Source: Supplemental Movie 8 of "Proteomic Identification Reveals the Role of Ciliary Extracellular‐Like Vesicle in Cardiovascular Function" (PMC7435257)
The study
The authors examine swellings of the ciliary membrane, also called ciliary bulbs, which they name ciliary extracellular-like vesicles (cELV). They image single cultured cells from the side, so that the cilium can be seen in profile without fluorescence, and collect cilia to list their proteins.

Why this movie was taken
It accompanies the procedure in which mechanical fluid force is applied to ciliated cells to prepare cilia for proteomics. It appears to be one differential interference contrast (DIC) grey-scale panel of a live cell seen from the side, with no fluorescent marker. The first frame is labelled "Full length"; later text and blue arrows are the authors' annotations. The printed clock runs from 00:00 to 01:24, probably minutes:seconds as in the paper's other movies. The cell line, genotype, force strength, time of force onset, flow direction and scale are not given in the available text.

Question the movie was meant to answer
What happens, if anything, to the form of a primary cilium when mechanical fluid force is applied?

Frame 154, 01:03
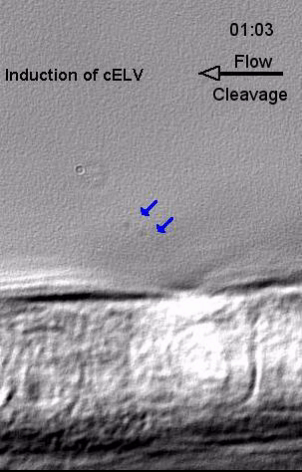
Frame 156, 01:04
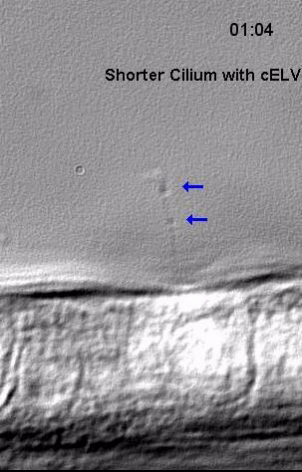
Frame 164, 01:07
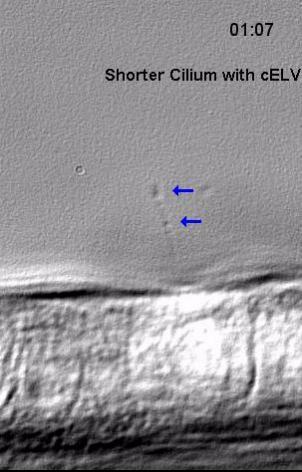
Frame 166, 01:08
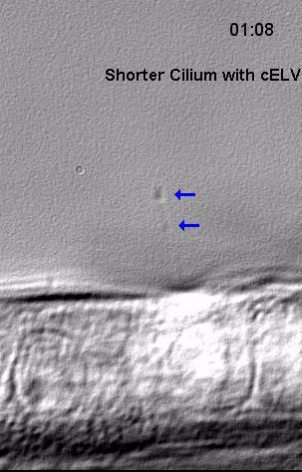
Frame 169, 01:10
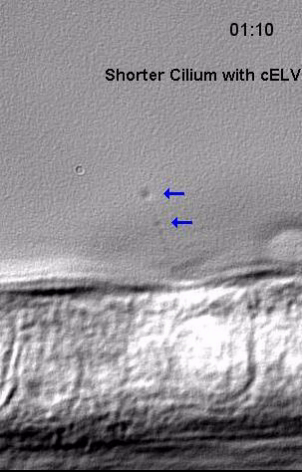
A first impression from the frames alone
Geometry argues against the distal body simply becoming the upper spot; loss may occur at recoil, after the 'Cleavage' label. Seen: until 01:03 the distal body lies beside the static speck, and its straight-line distance from the ciliary base is roughly 1.3 to 1.4 times that of the upper spot at 01:04 (contact-sheet estimate; base position approximate). Inference: if the body is tethered to this shaft, that projected distance is a minimum for its position along the shaft. A fixed bulb could then look as close as the upper spot only if the recoiled shaft tilts strongly out of plane, or if the bulb slid toward the base. Also seen: a hooked streak beyond the upper spot at 01:04, gone soon after, and a conspicuous dark body downstream at 01:06. The distal body is present when 'Cleavage' is labelled, so separation, if real, more likely accompanies unloading or whip-back than steady drag.

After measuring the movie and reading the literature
Cilium loses its tip during a movie cut
In this one cilium, a body held far out during flow is not simply the upper bulb seen afterwards, so the outer part was probably lost. The movie jumps at exactly that moment, so it cannot show whether the loss happened under flow or when the flow stopped.

What cannot be shown comes first. The movie jumps exactly when the flow label vanishes, so no separation is seen and its timing cannot be tested. All that follows rests on one cilium.

That cilium, about 7 µm long, is bent by flow, becomes beaded and carries a bulb-like body far downstream. Afterwards a shorter upright cilium with two bulbs appears. The first reader argued that the far body cannot simply be the upper bulb, and that loss may have come with the whip-back.

The geometry holds. The body is farther from the base in 32 of 32 images (120 ± 9 px) than the upper bulb in any of 20 (about 80 px). Shifting the base leaves the ratio at 1.47-1.69. Projection only shortens a distance, so a fixed bulb would need about 50 degrees of tilt and some 4 µm of defocus; yet bulb and shaft are sharp together after flow. There is a margin of error: the lower bulb lies 2-5 px nearer than the nearest in-flow knot, and neither later bulb matches a knot exactly.

The body seems to belong to this cilium. It stays put in flow, its steps follow those of the nearest knot (r = 0.53 and 0.68), and a faint, patchy line joins them. Shared gusts could explain part of this. After flow no clear shaft is detected beyond the upper bulb, but the pre-flow distal shaft was itself only weakly detected, so a defocused remnant is not excluded. In Movie S2 a bulb returned to almost its original distance. Loss of the distal segment is the best inference, at about 65%.

The timing claim fails for lack of evidence. Between 154 and 156 the cell shifts 2.5 px and texture correlation falls to 0.80, against about 0.99 for ordinary neighbours and 0.96 at flow onset. I infer missing time or refocusing. The body is present in both 'Cleavage' images checked, but release under drag in the gap is equally compatible, and losing the tip would itself let the shaft straighten. None of three other movies dates a loss to flow stop: S4-B is unresolved, and in S4-C a bulb appears to leave under flow. The streak lasts one image, and the dark body at 01:06 is one of several loose bodies.

The source legend already states that part of the cilium was released, and Figure S8b shows before and after. Partial shedding is also known without flow. What is left is a distance check and a caution about dating the break.

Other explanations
A. The bulb slid or fused basally and the distal shaft retracted, curled or went out of focus, with no loss: about 18%. For: the authors report moving cELV; two bulbs in flow become one after it in S2; the later spots match neither knot exactly. Against: no clear shaft beyond the upper spot, so sliding alone is not enough.

B. The distal body was a snagged particle or part of another cilium: about 13%. For: not seen before the cut at 61-64; loose bodies are common. Against: over 30 images in place in flow, coupled motion, faint connecting line. The cilium would still be shorter than before flow.

C. A fixed bulb with strong out-of-plane tilt: about 4%. Against: simultaneous focus of shaft and spot.

D. Within the loss reading, release under drag in the missing interval: not excluded, and favoured over recoil by S4-C and by the authors' 'Cleavage' label while flow is on.

E. The streak at 156 or the dark body at 161 is the released piece: untestable at about one image per second with loose bodies in view.

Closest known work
Nearest: PMC7435257 (source; opened). Same cilium and the same conclusion that part was released; in what I read it does not place the loss relative to unloading. PMC6699714 (opened): live imaging of IMCD3 cilia with whole and some partial distal shedding, tubulin in shed fragments; serum-triggered. PMC8077156 (opened): flow used to release ciliary vesicles for proteomics; no live timing in the passages read. Abstract openings only: PMC6219037 (distal tip excision in glioma cilia), PMC8986075 (high shear and endothelial cilium loss), PMC3555858 (hinged bending in flow). Left as new: only the distance check and the warning that the movie cannot date the break; no new biology.

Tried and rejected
First automatic tracking and first straightened-shaft average were contaminated by annotation arrows; redone with masks. Treating 01:03 to 01:04 as a continuous one-second recoil was rejected on the jump in cell texture. Out-of-plane tilt was rejected on focus. Naming the dark body at 161 as the shed piece was rejected as untestable. A radial-profile ring measurement failed because tracked centres sat on ring walls, so ring width is by eye; many other body images in flow are compact, not rings. Comparing the legend's 49x playback with the clock was dropped because the native frame rate was unavailable.

